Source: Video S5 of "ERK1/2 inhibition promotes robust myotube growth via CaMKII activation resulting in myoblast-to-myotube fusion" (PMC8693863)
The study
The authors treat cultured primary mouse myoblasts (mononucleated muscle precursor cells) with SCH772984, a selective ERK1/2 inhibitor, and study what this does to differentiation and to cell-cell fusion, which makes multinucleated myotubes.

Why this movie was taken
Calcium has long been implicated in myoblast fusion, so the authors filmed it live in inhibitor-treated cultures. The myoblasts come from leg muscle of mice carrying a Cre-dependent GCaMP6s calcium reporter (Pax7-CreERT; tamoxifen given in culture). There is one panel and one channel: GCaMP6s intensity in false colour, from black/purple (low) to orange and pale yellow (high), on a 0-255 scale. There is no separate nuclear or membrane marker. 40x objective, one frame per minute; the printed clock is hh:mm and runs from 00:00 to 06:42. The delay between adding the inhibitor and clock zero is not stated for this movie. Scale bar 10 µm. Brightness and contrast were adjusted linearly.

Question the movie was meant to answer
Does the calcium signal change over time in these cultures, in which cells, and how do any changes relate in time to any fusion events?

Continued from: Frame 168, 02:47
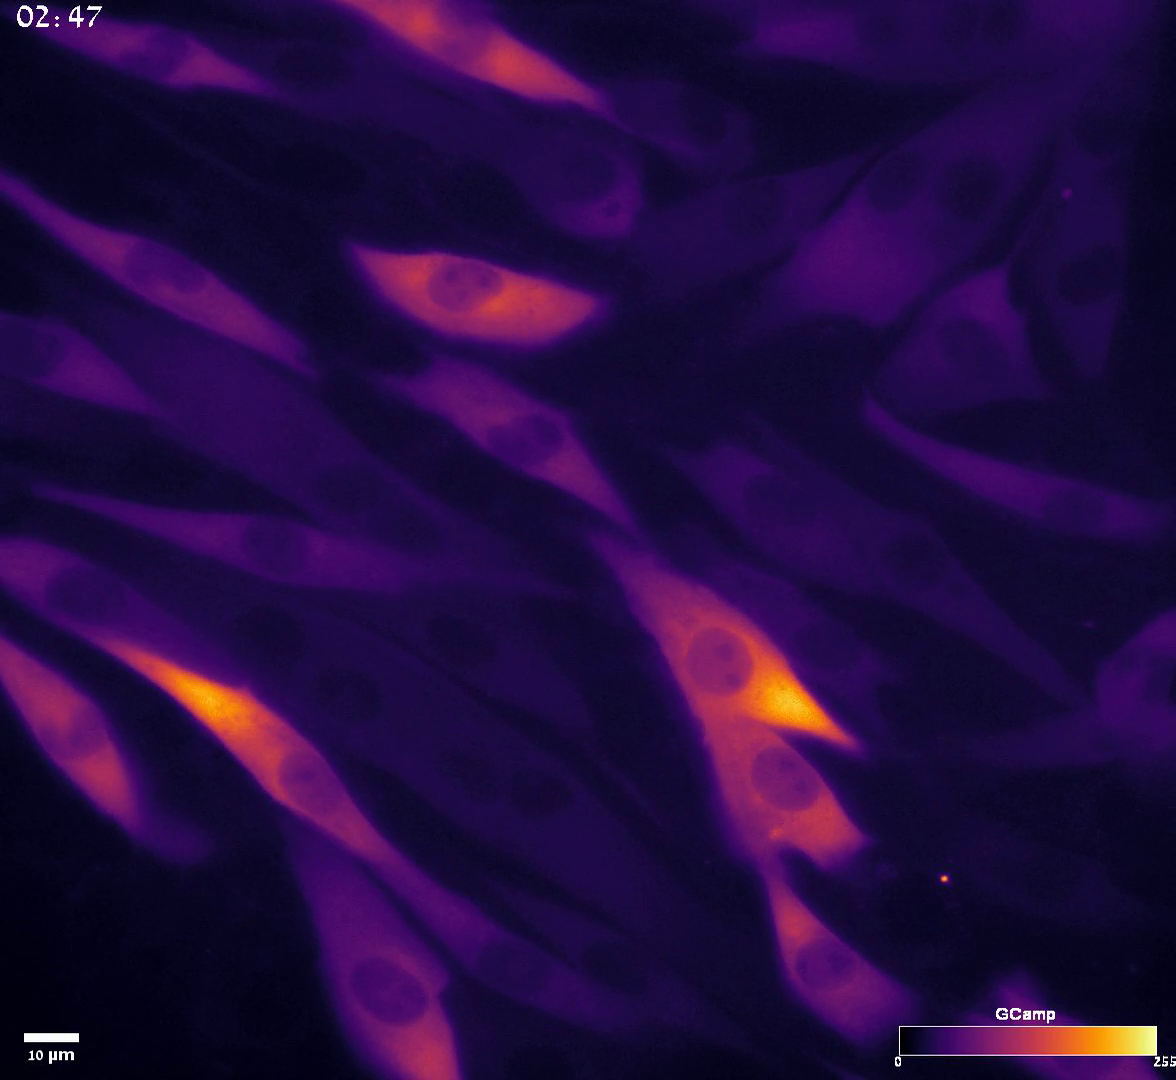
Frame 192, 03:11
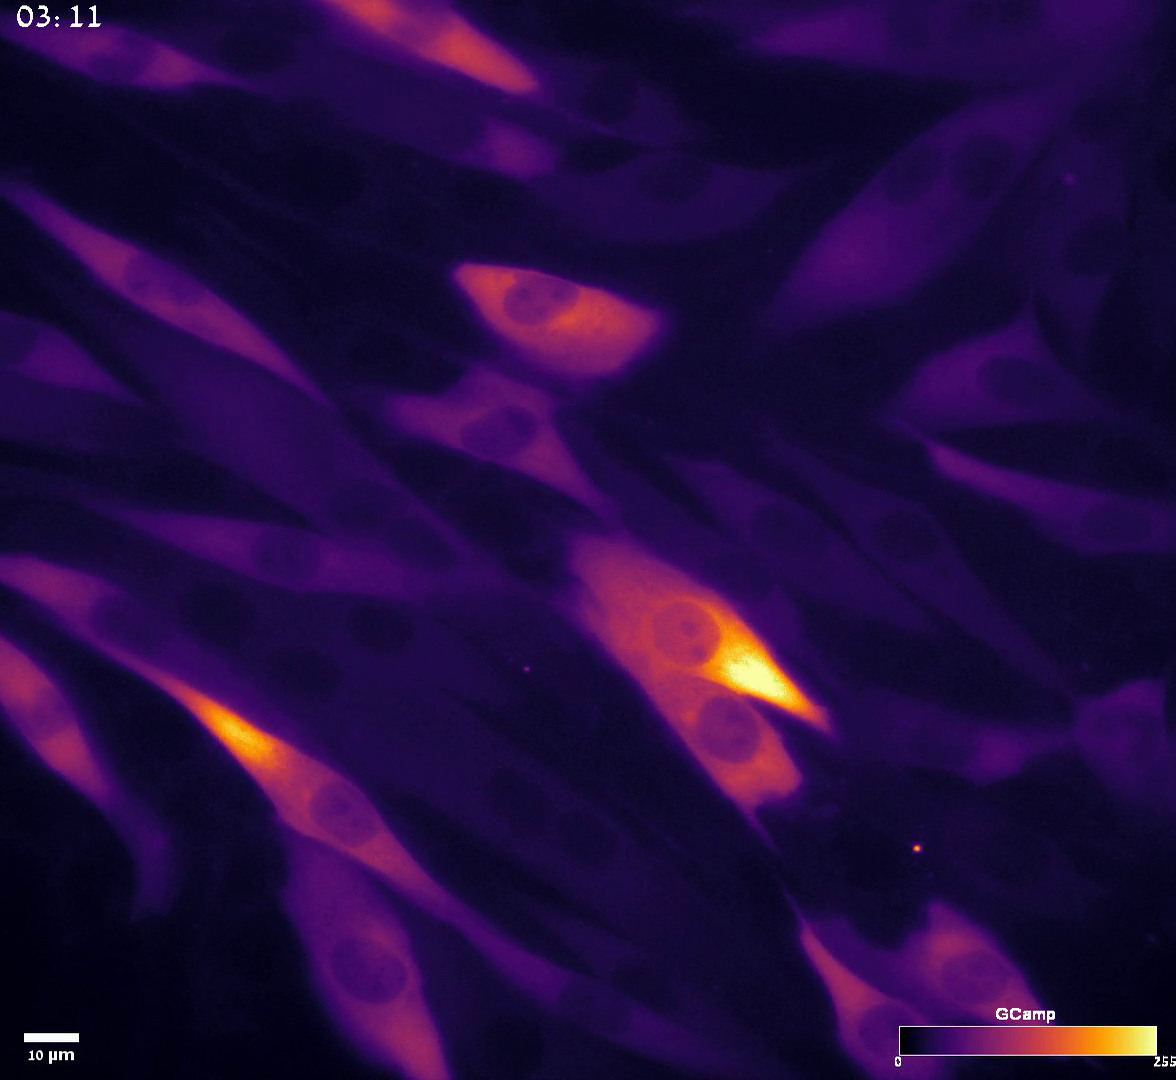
The first bright myoblast now raises calcium further and holds it there. GCaMP6s behind its nucleus climbs from 02:51 to 02:59, then stays near the top of the scale through 03:11, while the wedge-shaped rear changes little. Thickness may set part of the steady contrast but hardly explains the climb. Free calcium should even out within seconds, so a lasting difference suggests continued local entry or ER/SR release.

The newcomer moves with this cell and closes in, their nuclei drawing from about 24 to 19 µm apart. Their forward cytoplasm looks continuous, but a cleft still divides their rears and the newcomer brightens little. They may be fusing or preparing to; sensor mixing is not yet demonstrable.

The second cell's tail brightens at 02:51, fades by 02:55 and partly recovers at 02:59 as it trails away, so its transients recur without visible fusion. The left cell advances about 9 µm with its rear still bright, which keeps a migration role plausible.

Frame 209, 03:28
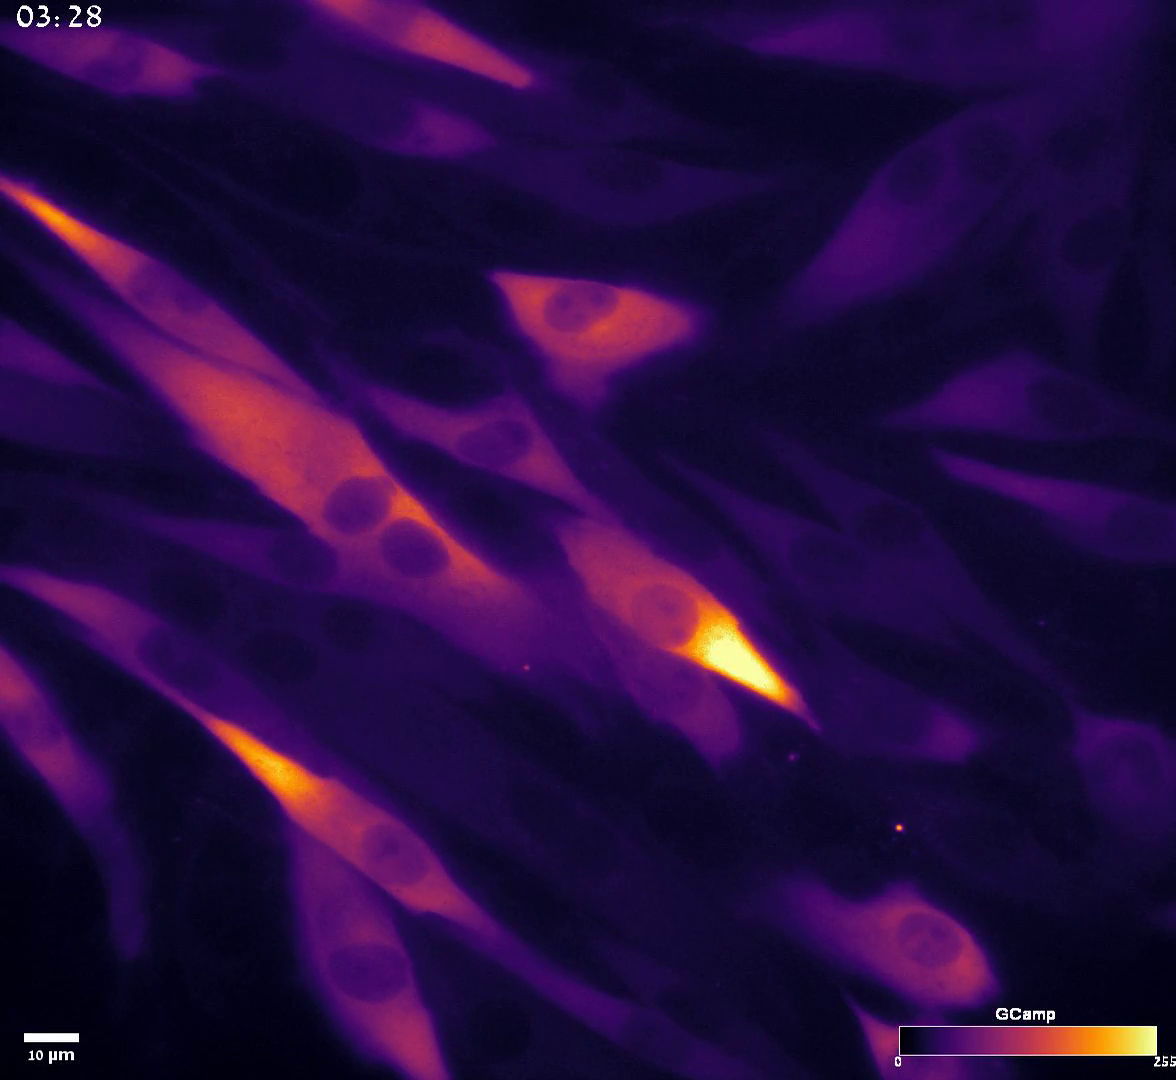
The long binucleated cell on the left probably fuses twice in seven minutes, and its calcium rises with each event. At 03:21 a dim spindle cell along its lower flank starts emptying: it falls to near background by 03:24 while the binucleated body doubles, and its nucleus now lies against the original pair. In that first minute their contact zone and the shared tip flash above the earlier level of either cell, then drop back, so sensor mixing alone cannot explain the flash; a local calcium burst at the fusion site probably adds to it.

At 03:26 the newcomer beside the first bright cell begins to lose its sensor, and by 03:28 its rear has lost more than half its brightness. The adjoining tip of the binucleated cell brightens in that same first minute and its main body climbs steeply from 03:27. The first cell keeps its bright rear, so the newcomer's partner was the binucleated cell. The body gains nearly three times the signal the newcomer loses, so raised calcium must contribute. ER/SR release or membrane entry could supply it; the frames cannot say which. Neither fusion is preceded by a rise in the binucleated cell: its body is flat until 03:20 and holds a plateau at 03:25-03:26. The newcomer itself brightens slightly from 03:22 to 03:25, which could be calcium or thickening.

The spindle cell on the upper flank flashes at its far tail at 03:28, with a dark boundary intact.

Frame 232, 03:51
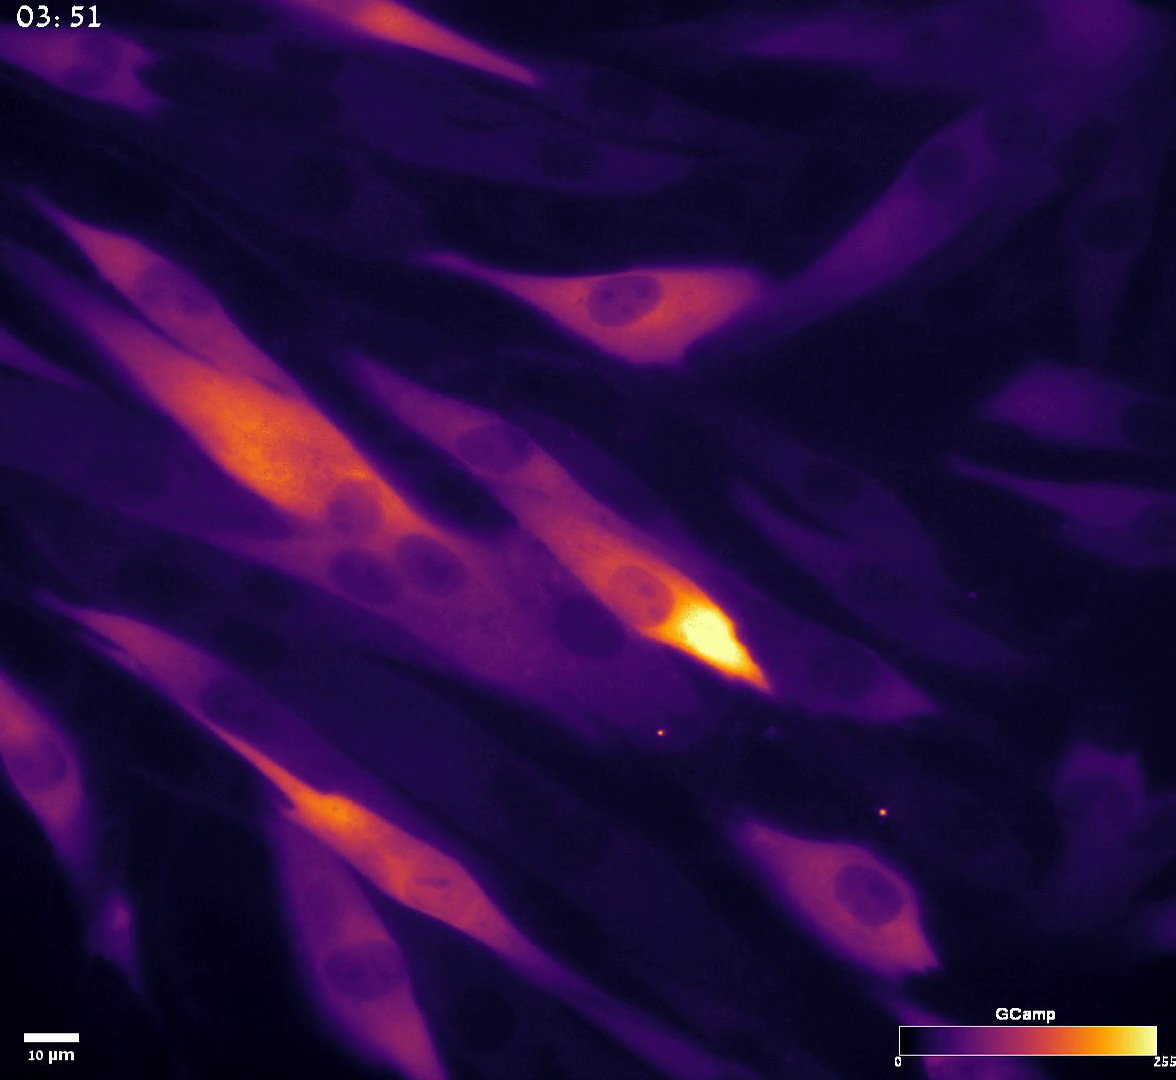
The binucleated cell has become a small multinucleated myotube and keeps its calcium raised after its two probable fusions. GCaMP6s in its main body climbs until about 03:30, then stays level through 03:51, so this is a sustained rise. The nucleus of the dim flank cell moves about 12 µm to sit beside the original pair in continuous cytoplasm. The newcomer's remaining outline dissolves by about 03:40, leaving a nucleus in the spreading expanse joined to the same cell. The expanse stays dimmer than the body, so mixing may be incomplete, the region thinner, or calcium higher in the body. The sustained rise followed the loss of sensor from these partners, so here calcium fits a response to joining, or a signal for what comes next, better than a trigger.

The first bright cell keeps its hot rear and presses its opposite end against the central spindle cell. Their boundary blurs, but their unequal signals leave fusion unproven.

Elsewhere, the spindle cell's tail dims by 03:32 as it retracts, and another tail at the left flashes briefly then, consistent with retraction-linked transients separate from fusion.

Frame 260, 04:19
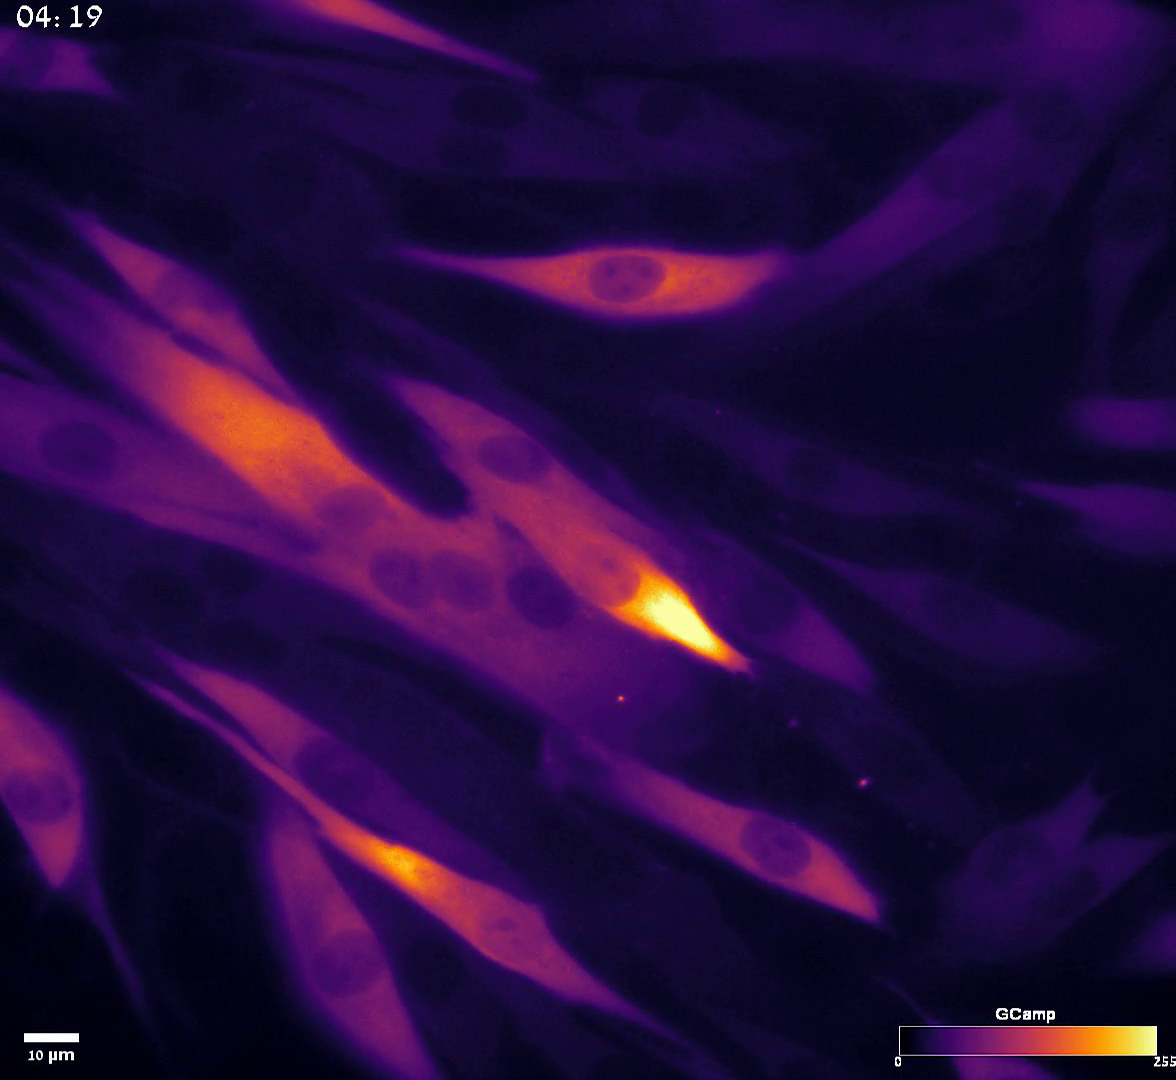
The new myotube is consolidating its nuclei while its calcium stays raised. The newcomer's nucleus closes from about 30 to 15 µm from its nearest neighbour, so the four nuclei now lie grouped in continuous cytoplasm. This strengthens the fusion reading; in other myotubes, microtubule motors gather newly added nuclei. The step between bright body and dim expanse softens, consistent with sensor mixing. A dim cell on the far left, against the myotube's flank, brightens steadily from about 04:01 to 04:15 and then levels off. That slow climb differs from the one- to three-minute steps of the earlier fusions, and a clear edge remains, so its own calcium rise or spreading over the myotube is more likely than fusion.

The first bright cell keeps its hot rear as its nucleus closes to within about 27 µm of the central cell's, from 38. Their cytoplasms now match where they meet, making fusion plausible, but a dark cleft still separates the first cell from part of the myotube.

A spindle cell that entered from the lower right, distinct from the second cell that left the field there, elongates toward the myotube and crawls about 19 µm without a hot rear, so such a signal is not needed for migration. The lower-left cell, advancing similarly, keeps one.

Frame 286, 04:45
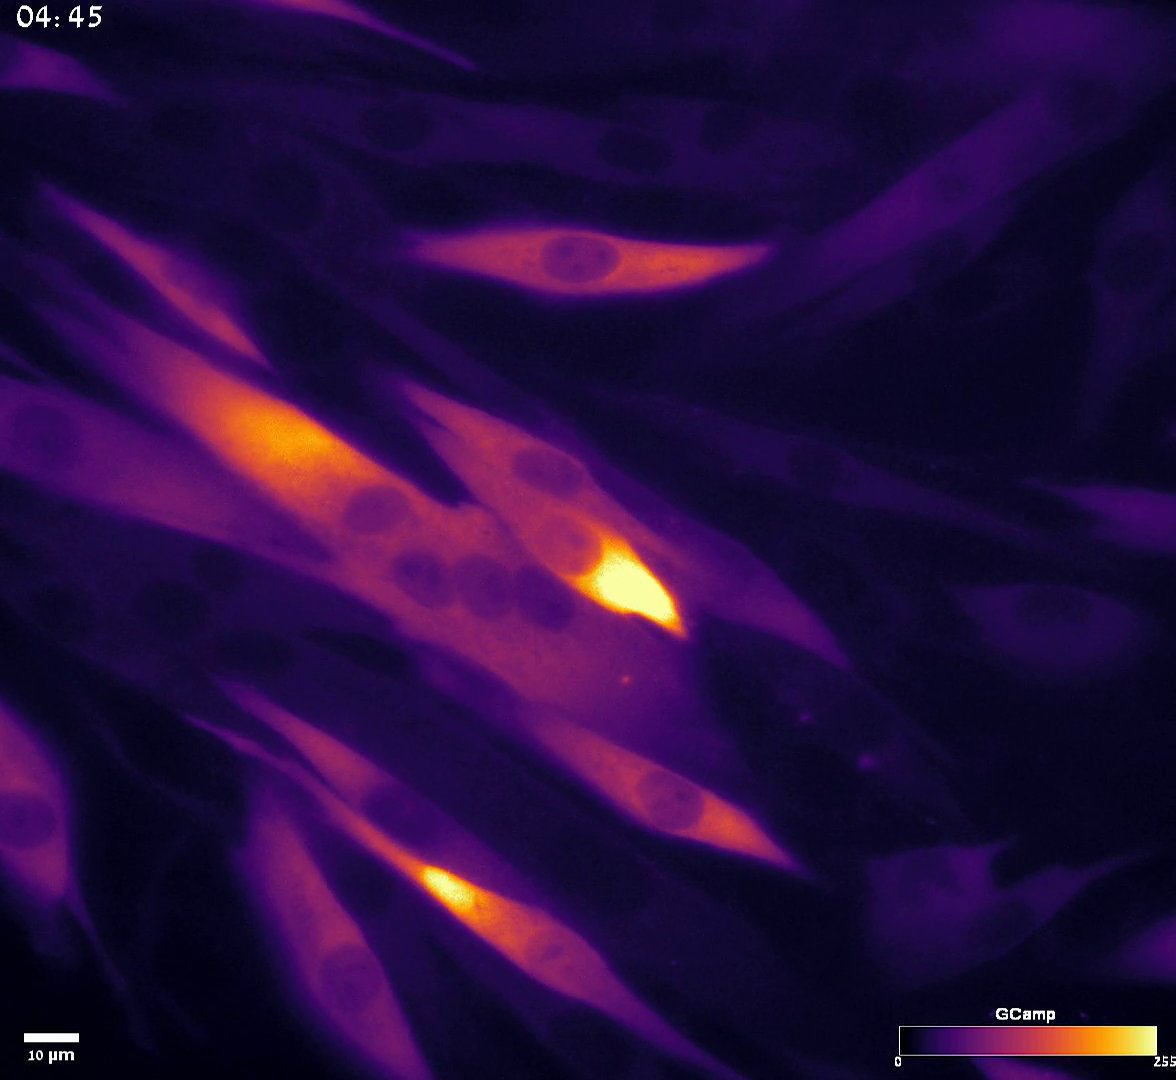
The first bright myoblast draws in over the central spindle cell, with calcium high behind its nucleus throughout, but the two probably remain separate. Their nuclei close from about 27 to 14 µm, yet their front tips stay divided by a notch and the first cell's nucleus stays clearly brighter than the spindle's, so this looks like tight overlap. The rear tip advances about 13 µm as the rear shortens and broadens, consistent with calcium-driven contraction. Thickening probably adds to the enlarged hot area, and saturation hides any further rise. The cleft with the myotube has narrowed, but an edge remains.

The myotube keeps its calcium raised. The newcomer's nucleus moves to about 11 µm from its neighbour and its expanse brightens, supporting continued sensor mixing. The far-left cell still shows a clear step against it, and its nucleus moves away.

The spindle cell from the lower right crawls about 21 µm to the myotube's edge, its rear rounding and brightening slightly around 04:32 before tapering. The lower-left cell's rear brightens as it advances, again without visible fusion. A broad cell beside it flashes along its whole visible length at 04:42 and is back to its earlier level a minute later, also without fusing, so brief cell-wide calcium rises are not specific to fusion.

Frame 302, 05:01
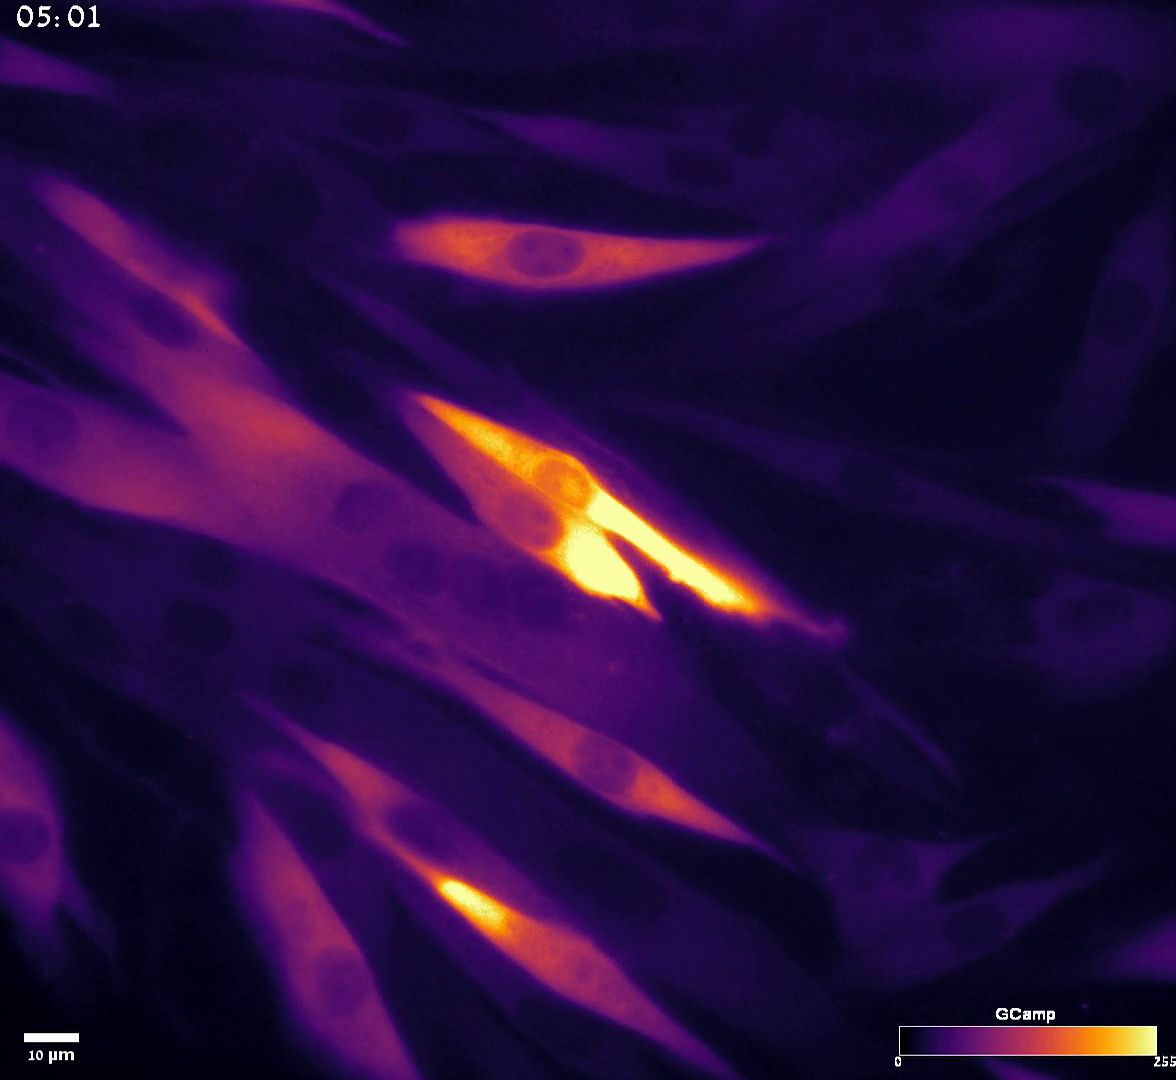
The central spindle myoblast fires a whole-cell calcium flash. Its upper process flickers at 04:48, flares again at 04:58, and between 05:00 and 05:01 GCaMP6s jumps to high levels even over the nucleus and to saturation in the opposite arm. The arm keeps its width, and a thin trailing strand becomes visible only because it lights up, so this single frame shows a rise in calcium without visible contraction. A sharp step separates it from the dimmer front of the first bright cell, confirming two cytoplasms. Their tight contact suggests one may have triggered the other, but this is a guess.

The myotube has probably gained two partners. The far-left cell brightens abruptly at 04:46-04:47 as the myotube's hot body dims, and their step largely disappears. At 04:56-04:57 a nearly unlabelled strip at the upper left fills with sensor in about two minutes, exposing one more nucleus in cytoplasm continuous with the myotube. No flash precedes either in these one-minute frames. Instead the myotube's body keeps fading, by about a third over ten minutes, including its far expanse; sensor dilution and falling calcium could both contribute, so its rise was prolonged but not permanent.

